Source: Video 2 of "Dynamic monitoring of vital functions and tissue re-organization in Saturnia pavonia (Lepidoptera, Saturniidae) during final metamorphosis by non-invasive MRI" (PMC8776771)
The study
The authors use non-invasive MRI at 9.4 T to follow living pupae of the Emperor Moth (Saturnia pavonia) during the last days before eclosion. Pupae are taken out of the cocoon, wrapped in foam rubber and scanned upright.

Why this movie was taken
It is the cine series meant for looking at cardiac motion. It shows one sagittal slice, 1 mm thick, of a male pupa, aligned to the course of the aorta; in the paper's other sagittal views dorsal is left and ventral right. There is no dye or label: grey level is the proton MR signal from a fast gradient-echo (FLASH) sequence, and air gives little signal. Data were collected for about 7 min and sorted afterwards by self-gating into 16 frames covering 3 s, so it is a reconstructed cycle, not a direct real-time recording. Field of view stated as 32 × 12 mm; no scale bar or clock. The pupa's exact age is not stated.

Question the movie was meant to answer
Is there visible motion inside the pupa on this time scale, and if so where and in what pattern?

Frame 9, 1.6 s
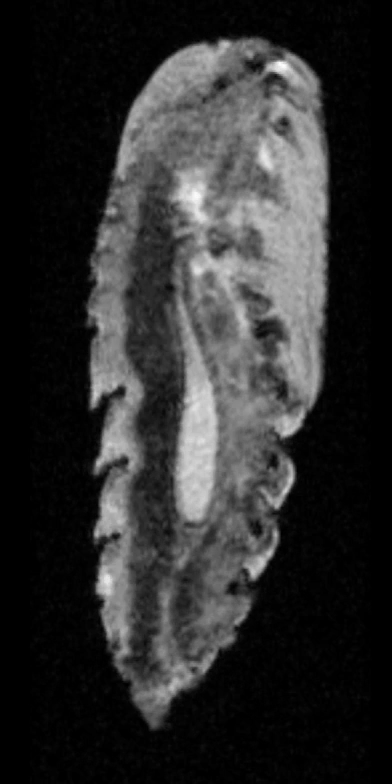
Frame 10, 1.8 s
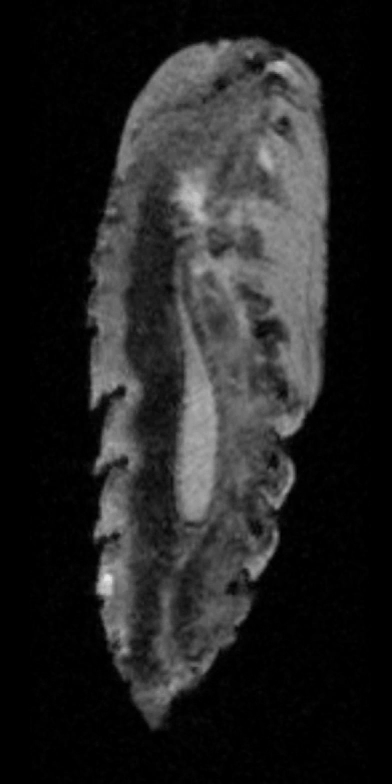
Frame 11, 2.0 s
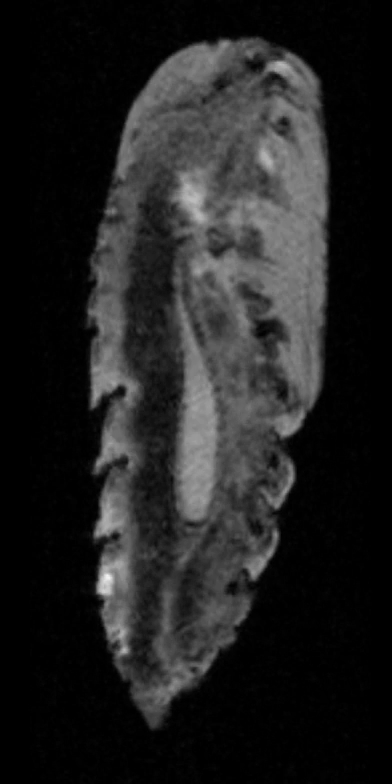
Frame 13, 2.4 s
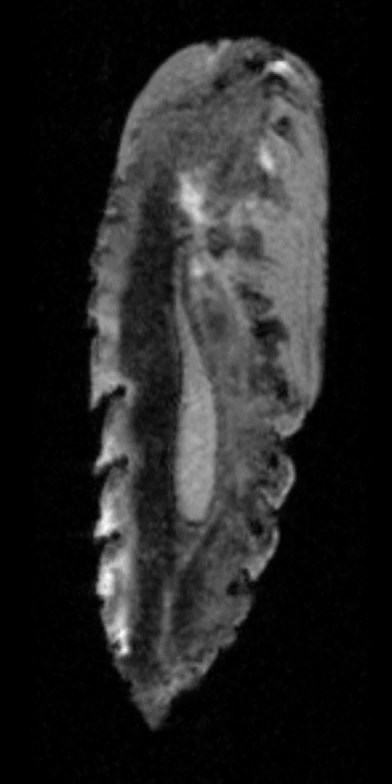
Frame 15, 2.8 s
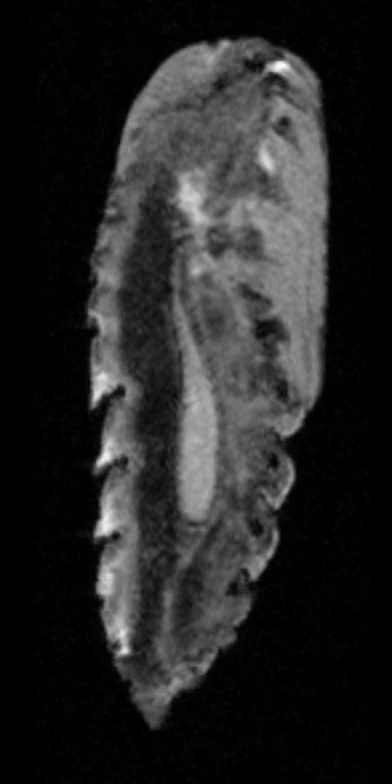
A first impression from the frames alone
Stationary, segmental bright sites light up in sequence, which suggests haemolymph entering from the sides. Seen: signal rises and falls at fixed places near the folds. The rear sites come first, then the second fold, then the first, and no single spot slides along the wall. Established: in a gradient-echo sequence, fluid new to the slice is bright because it has not been saturated, and insect hearts take in haemolymph through segmental valved openings (ostia) as they refill. Inference: the slice follows the vessel, so fluid running along it stays in the slice and should lose this advantage. Fixed sites that brighten as the local layer thickens again therefore fit entry from beside the slice, possibly through ostia. Alternatives are the vessel bending in and out of the slice at each fold, or tissue moving through it.

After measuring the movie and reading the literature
Moth pupa heart brightens segment by segment while refilling
In an MRI movie of one living moth pupa, fixed patches under the back light up mostly one after another from near the tail towards the head, and five of the six are brightest as that stretch of the heart layer swells again, which suggests, but does not prove, that fresh blood enters each segment locally.

What is missing comes first. No velocity map, neighbouring slice or anatomy of the ostia exists here, so entry from the side is untested. There is one pupa, and no second cine among four other movies; Video 5 repeats this one.

An insect heart is a tube under the back. A squeezing wave runs along it, and fluid re-enters through paired openings, the ostia, as each stretch relaxes (established; mosquito). Does this movie show that refilling?

The patches are real. The file rescales each frame separately. After correction with a static wing region, 6 of 6 dorsal patches brighten 1.4 to 1.8-fold, while ventral folds barely change. While bright, each stays within about 0.13 mm. Three of five neighbouring pairs light clearly tail to head, at about 9 mm/s; the rearmost site lags the next by 0.3 s, and the foremost two tie. Inside the three front patches timing runs slightly tailward, against the wave, which I cannot explain. The inner edge of the dorsal layer carries a headward wave at about 7 mm/s over five sites.

The main evidence is timing. At 5 of 6 sites brightness leads greatest thickness by about a quarter cycle and follows the rate of thickening (r 0.61-0.77), not thickness. The foremost site fails. This is what refilling predicts; a bolus driven ahead of the squeeze should be bright during thinning. Peak pixels exceed the brightest static dorsal-layer pixel by more than half, and the cuticle beside the sites is still, so shifting tissue explains little. By calculation, fluid kept in the slice loses its excess in about a third of a second. Yet the front site f1, 0.8 s after s4, is almost as strong. Inference: less-saturated fluid is added along the way.

The route stays open: ostia, fluid displaced in the sinus outside the heart, or a tube weaving through the slice. Seen from the back, the angiogram heart strays about half a millimetre from a straight line, less than the slice, but the finer wiggle is similar in other views, and it may be another animal. The navigator slice may also saturate neighbouring fluid.

The source paper reports compression and heart rate; Fig. 5A shows the patches without comment. Bright inflow in a moth pupa's dorsal vessel was seen by MRI in Manduca, and apparent ostial entry by X-ray in grasshopper. What is left as new is the segmental order and its lead on wall thickening, a new case of known physiology. Velocity-encoded cine in adjacent slices would decide.

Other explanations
1. Vessel weaving in and out of the slice, so fluid carried along it re-enters at each segment (about 22%). For: fixed windows, dim gaps, wavy heart on the angiogram; the largest peak-to-peak wiggle left after a smooth curve is removed is similar in near-dorsal (7.1-8.5 px) and other views (7.7-12.4 px, frames 100-150). Against: departure from a straight line is 7.6-9 px in near-dorsal frames 165-172, against 16-26 px in frames 100-150; that is roughly 0.4-0.5 mm by an approximate scale, below the 1 mm slice. Possibly another pupa or age. Not excluded.
2. Tissue moving through the slice (about 6%). Against: peak above any static dorsal-layer tissue, still cuticle and fold marks, timing that follows rate. Pure through-plane motion cannot be measured here.
3. Haemolymph pushed sideways in the sinus outside the lumen by wall movement (inside the 65%, but not ostial). The vessel wall is not resolved, so lumen and sinus cannot be separated.
4. Bolus driven ahead of the squeeze. Against: 5 of 6 sites are brightest during re-thickening, not thinning; saturation should dim it. f0 is the exception.
5. Display scaling or gating artefact (under 4%). Scaling is real but removed; ventral controls weak; the cycle closes without a jump, 4.34 against 3.4-5.9 between other frames.

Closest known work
Nearest: PMC3061581 (passages and the section from offset 9000 read), MRI of Manduca sexta pupae. Same: bright pulses of haemolymph in the dorsal vessel in a sagittal slice, explained as fluid entering the field of view. Differs: 316 ms frames; no fixed segmental sites, order, wall timing or ostia in what I read.
PMC2672055 (passages read), X-ray of grasshopper heart. Same: bubbles apparently enter through presumed ostia and are swept forward. Differs: injected tracer, one segment in view, no multi-segment sequence in the passages read.
PMC6121077 (passages read), mosquito. Same: paired incurrent ostia in abdominal segments 2-7 used in forward beating. Differs: anatomy and immune cells, no MRI.
PMC8776771 (source, passages read): same movie, compression reported, bright sites not described.
Left as new: the order of segmental brightening and its quarter-cycle lead on wall thickening, in one pupa.

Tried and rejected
First edge measure (fixed threshold) gave bad rows at the folds; replaced by a local half-height edge. Strict rear-to-front order rejected: s5 lags s4 and f0 ties with f1. Quarter-cycle rule failed at f0. Perfect fixity rejected for f0-f2, which have a small tailward internal gradient. Lateral straightness of the heart holds against a straight line but not after a smooth curve is removed. Side spurs on the angiogram heart looked like inlets but could be pulsation ghosts; not used. Searches for Lepidopteran ostia positions found no usable open paper.

